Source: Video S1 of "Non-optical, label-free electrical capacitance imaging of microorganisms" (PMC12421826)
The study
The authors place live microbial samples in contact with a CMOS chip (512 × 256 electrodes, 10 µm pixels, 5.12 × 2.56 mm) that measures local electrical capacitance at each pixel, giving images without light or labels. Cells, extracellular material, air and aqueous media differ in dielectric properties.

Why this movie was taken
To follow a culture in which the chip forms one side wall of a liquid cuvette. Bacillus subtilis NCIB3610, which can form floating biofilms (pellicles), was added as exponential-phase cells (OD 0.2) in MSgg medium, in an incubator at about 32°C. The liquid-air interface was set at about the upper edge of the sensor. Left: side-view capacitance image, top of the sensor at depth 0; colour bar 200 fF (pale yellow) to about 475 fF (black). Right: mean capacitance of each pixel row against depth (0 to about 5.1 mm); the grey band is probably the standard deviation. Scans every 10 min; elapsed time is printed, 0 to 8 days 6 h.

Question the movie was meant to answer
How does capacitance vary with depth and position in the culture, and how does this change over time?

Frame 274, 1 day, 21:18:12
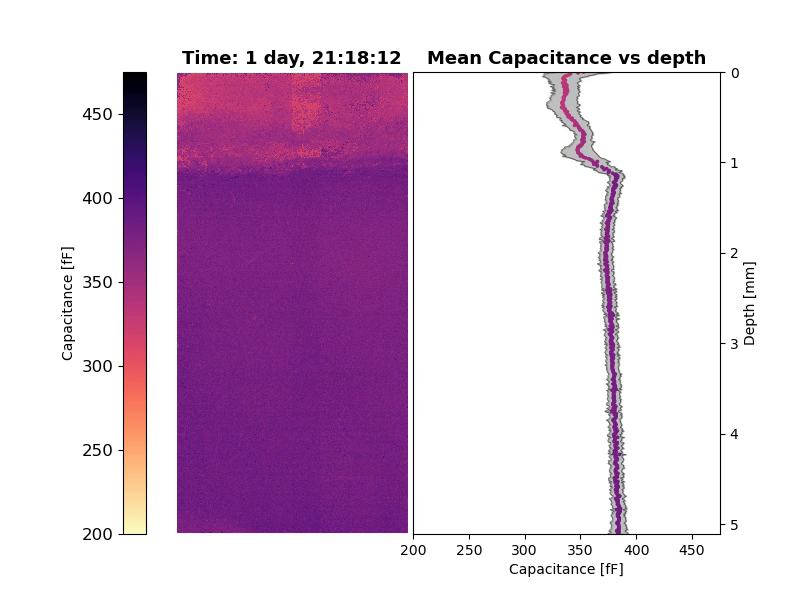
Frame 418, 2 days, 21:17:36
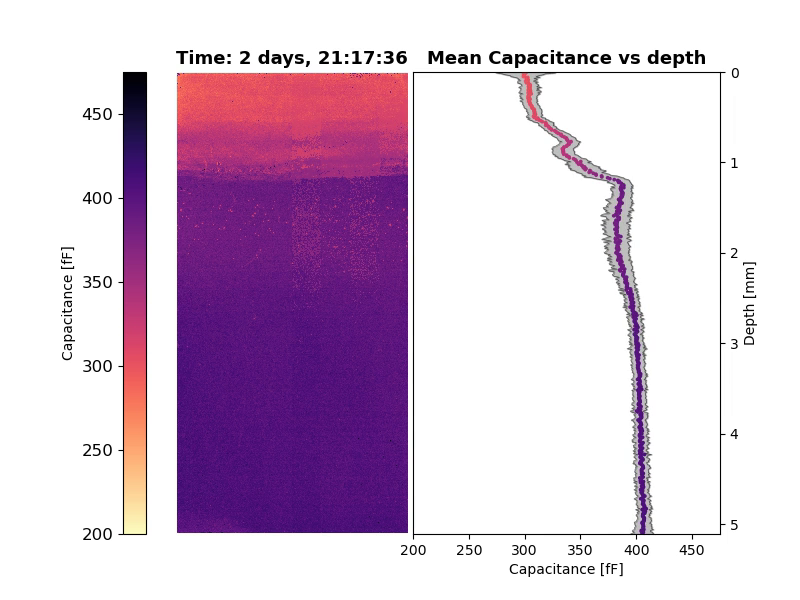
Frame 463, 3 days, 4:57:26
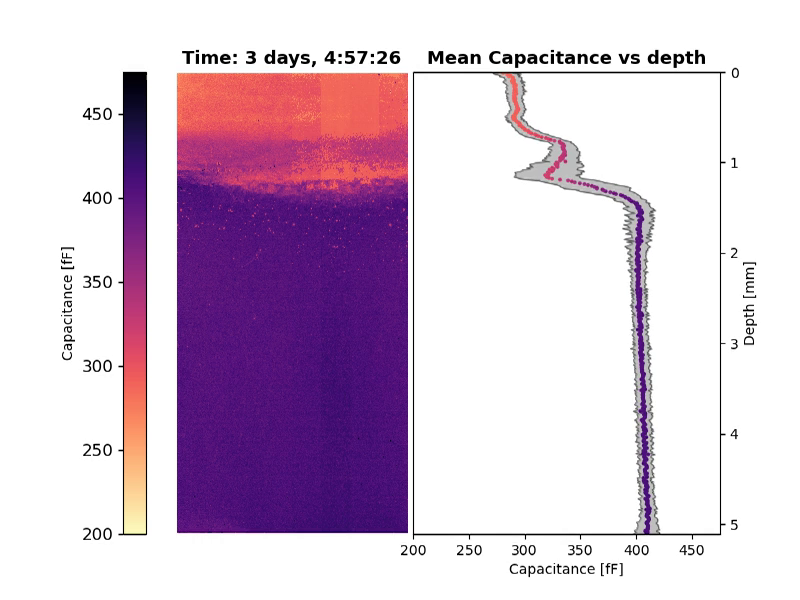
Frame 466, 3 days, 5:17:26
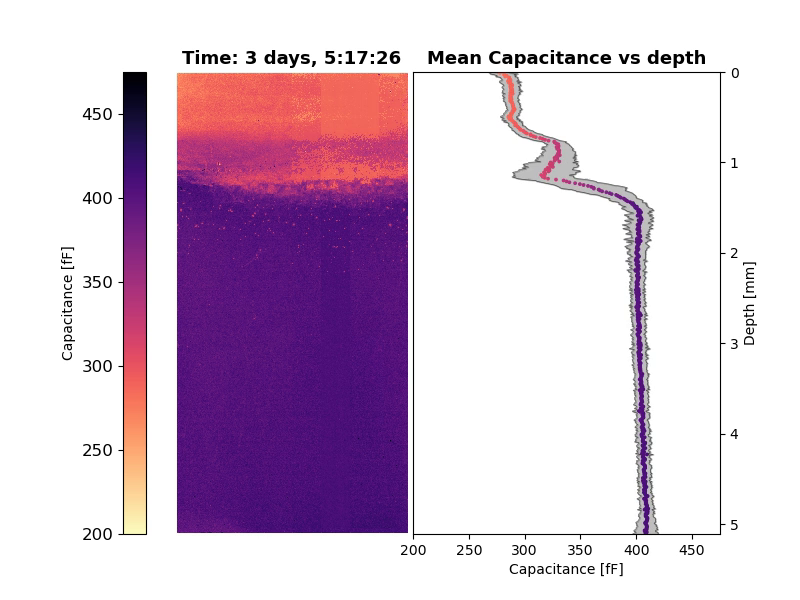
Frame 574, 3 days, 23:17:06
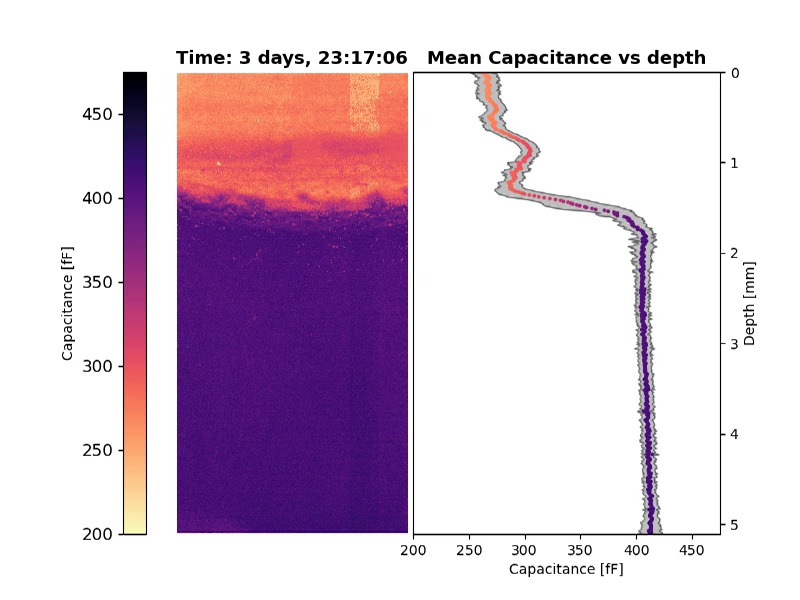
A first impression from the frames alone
Short capacitance dips recur in a zone that moves down with the film. Seen: brief drops, deepest near the film and grading back with depth, occur at 1 d 8:38, 2 d 6:37, 2 d 21:17, four times on day 3, at 4 d 10:41, 13:01 and 19:21, 6 d 5:21 and 10:21, 7 d 12:20 and 15:00, and 8 d 1:20. The affected zone ends near 2.3 mm on day 1, about 3.5 mm on day 4 and 4 mm or more on day 6, so it follows the film instead of staying on fixed electrodes. Day 3 intervals are about 4.5 to 5.5 h. Inference: the source lies at the air side or in the film. A drip of dilute condensate would float, lower ionic strength and diffuse away in tens of minutes. Sudden release or uptake of ions by the biofilm is more speculative. Growth is too slow.

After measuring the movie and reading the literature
Brief dilution-like pulses recur beneath a floating biofilm
In one week-long culture, the liquid just under a floating bacterial film lost capacitance and recovered within about an hour on 31 occasions, most likely because condensed water ran back in, although the source was not seen and an effect of the film itself is not ruled out.

The liquid beneath this Bacillus subtilis pellicle was not quiet. In one eight-day culture I count 31 brief losses of capacitance, 8 to 54 fF deep, in a layer hanging under the film. The film edge descends from about 1.1 to 3.0 mm and the layer follows it, with slope 0.96 and a nearly constant thickness of 1.1 mm to half depth. In 28 of 31 it is stronger on the left. The first reader was right about the events, but saw about half of them, and their spacing is irregular: gaps average 5.4 h with a CV of 0.70.

What cannot be tested comes first. There is no second movie, sterile culture, conductivity probe or temperature trace, and only every second scan is stored. One test went against the reader's picture, and mine: a layer spreading by vertical diffusion should deepen as it fades, and 0 of 7 strong dips did. Amplitude alone matches diffusion in 17 of 31, with 10 faster and 4 slower. Stirring or sideways exchange is needed, and that is inference.

The best evidence for dilution is what remains. After 22 of 24 usable dips the bottom liquid stays below matched quiet periods, by a median of 2.4 fF, while the film and the zone above it do not shift. A whole-chip gain change would have moved all of them. A passing temperature pulse would leave nothing.

The likeliest source is condensate, at about 60%. Methods describe a sealed cuvette warmed by its electronics, and Fig S1C shows a sister cuvette, from another run, with wet headspace walls. No drop was seen. Only 3 of 31 dips coincide with a rise above the film, two of them in one long disturbance, and similar rises occur without dips. Bigger dips do not leave bigger steps.

A film that takes up ions or expels dilute fluid would give the same layer and the same lasting loss. Known potassium signalling in this species is periodic and releases ions, a poor fit, but the movie cannot exclude a biological source.

The paper does not report the dips. Fig 6B averages over an hour, Fig 6D treats media variance as constant, and Fig S7C shows four other times. The nearest opened work describes evaporation and condensation over warm CMOS arrays in neuronal cultures. What is new is a depth-resolved record of individual pulses under one pellicle, mainly useful as a caution for this format. A sealed sterile cuvette scanned every minute would decide.

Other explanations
1. Film takes up ions or expels low-ionic fluid, about 20%. For: layer starts at the film; the lasting step fits equally; 28 of 31 dips have no wetting above. Against: gaps irregular; known potassium signalling RELEASES ions and is periodic, expected to raise the signal (inference). Not excluded.
2. Electrode, readout or reference artefact, about 7%. For: channel offsets are documented (Fig S2) and whole-chip shifts occur. Against: layer follows the film edge, crosses channels smoothly, and the after-step is confined to the liquid.
3. Cell streaks or plumes, about 5%. PMC6499031 has a 1 mm streak under pellicles, but as one sequence in about the first two days at local OD about 0.12, probably too dilute (inference).
4. Shed clumps or gas, about 5%. Against: most dips leave the bottom rows unchanged at the time; nothing is seen sinking.
5. Temperature pulse, about 3%. Heat crosses 1 mm in seconds (established knowledge) and would leave no lasting step; temperature was not recorded.

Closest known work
Nearest: PMC13731081 (opened by passages). CMOS array heat drives evaporation, and condensation on lids, and shifts ionic composition in neuronal cultures. Same cause class; no spatial record of single return events and no biofilm.

PMC12421826 (source, opened): same movie; film growth, enrichment and evaporation, not the dips.

PMC6499031 (opened by passages): streaks and plumes under B. subtilis pellicles; optical, cell density, one sequence.

PMC12694845 (opened by passages): periodic potassium signalling in flow-cell biofilms.

Left as new: a depth-resolved record of 31 brief pulses under one pellicle, each group followed by a small lasting loss in the liquid. Searches covered open titles and abstracts only.

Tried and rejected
Fixed electrodes: rejected, slope 0.96 to the film edge. Clock-like rhythm: rejected, CV 0.70. Day-night handling: dips at all hours.

Pure vertical diffusion: amplitudes alone in 13 selected larger dips looked good, but all 31 gave 17 within range, and shape failed in 7 of 7. My earlier use of diffusion as support is withdrawn.

Whole-chip gain change behind the lasting step: rejected, film and top unshifted.

Wetting as general proof of a drip: rejected, 3 of 31. An earlier binomial estimate (2 of 5 rises, p 0.04) used hand-picked rises and is not relied on.

A plain before-after bulk step is near zero (-0.4 to -0.8 fF); the loss appears only against the background rise in quiet windows (+2.6 to +2.8 fF).

Left-right gradient as scan delay: not likely, a scan takes 20 s. A check was a failed script.

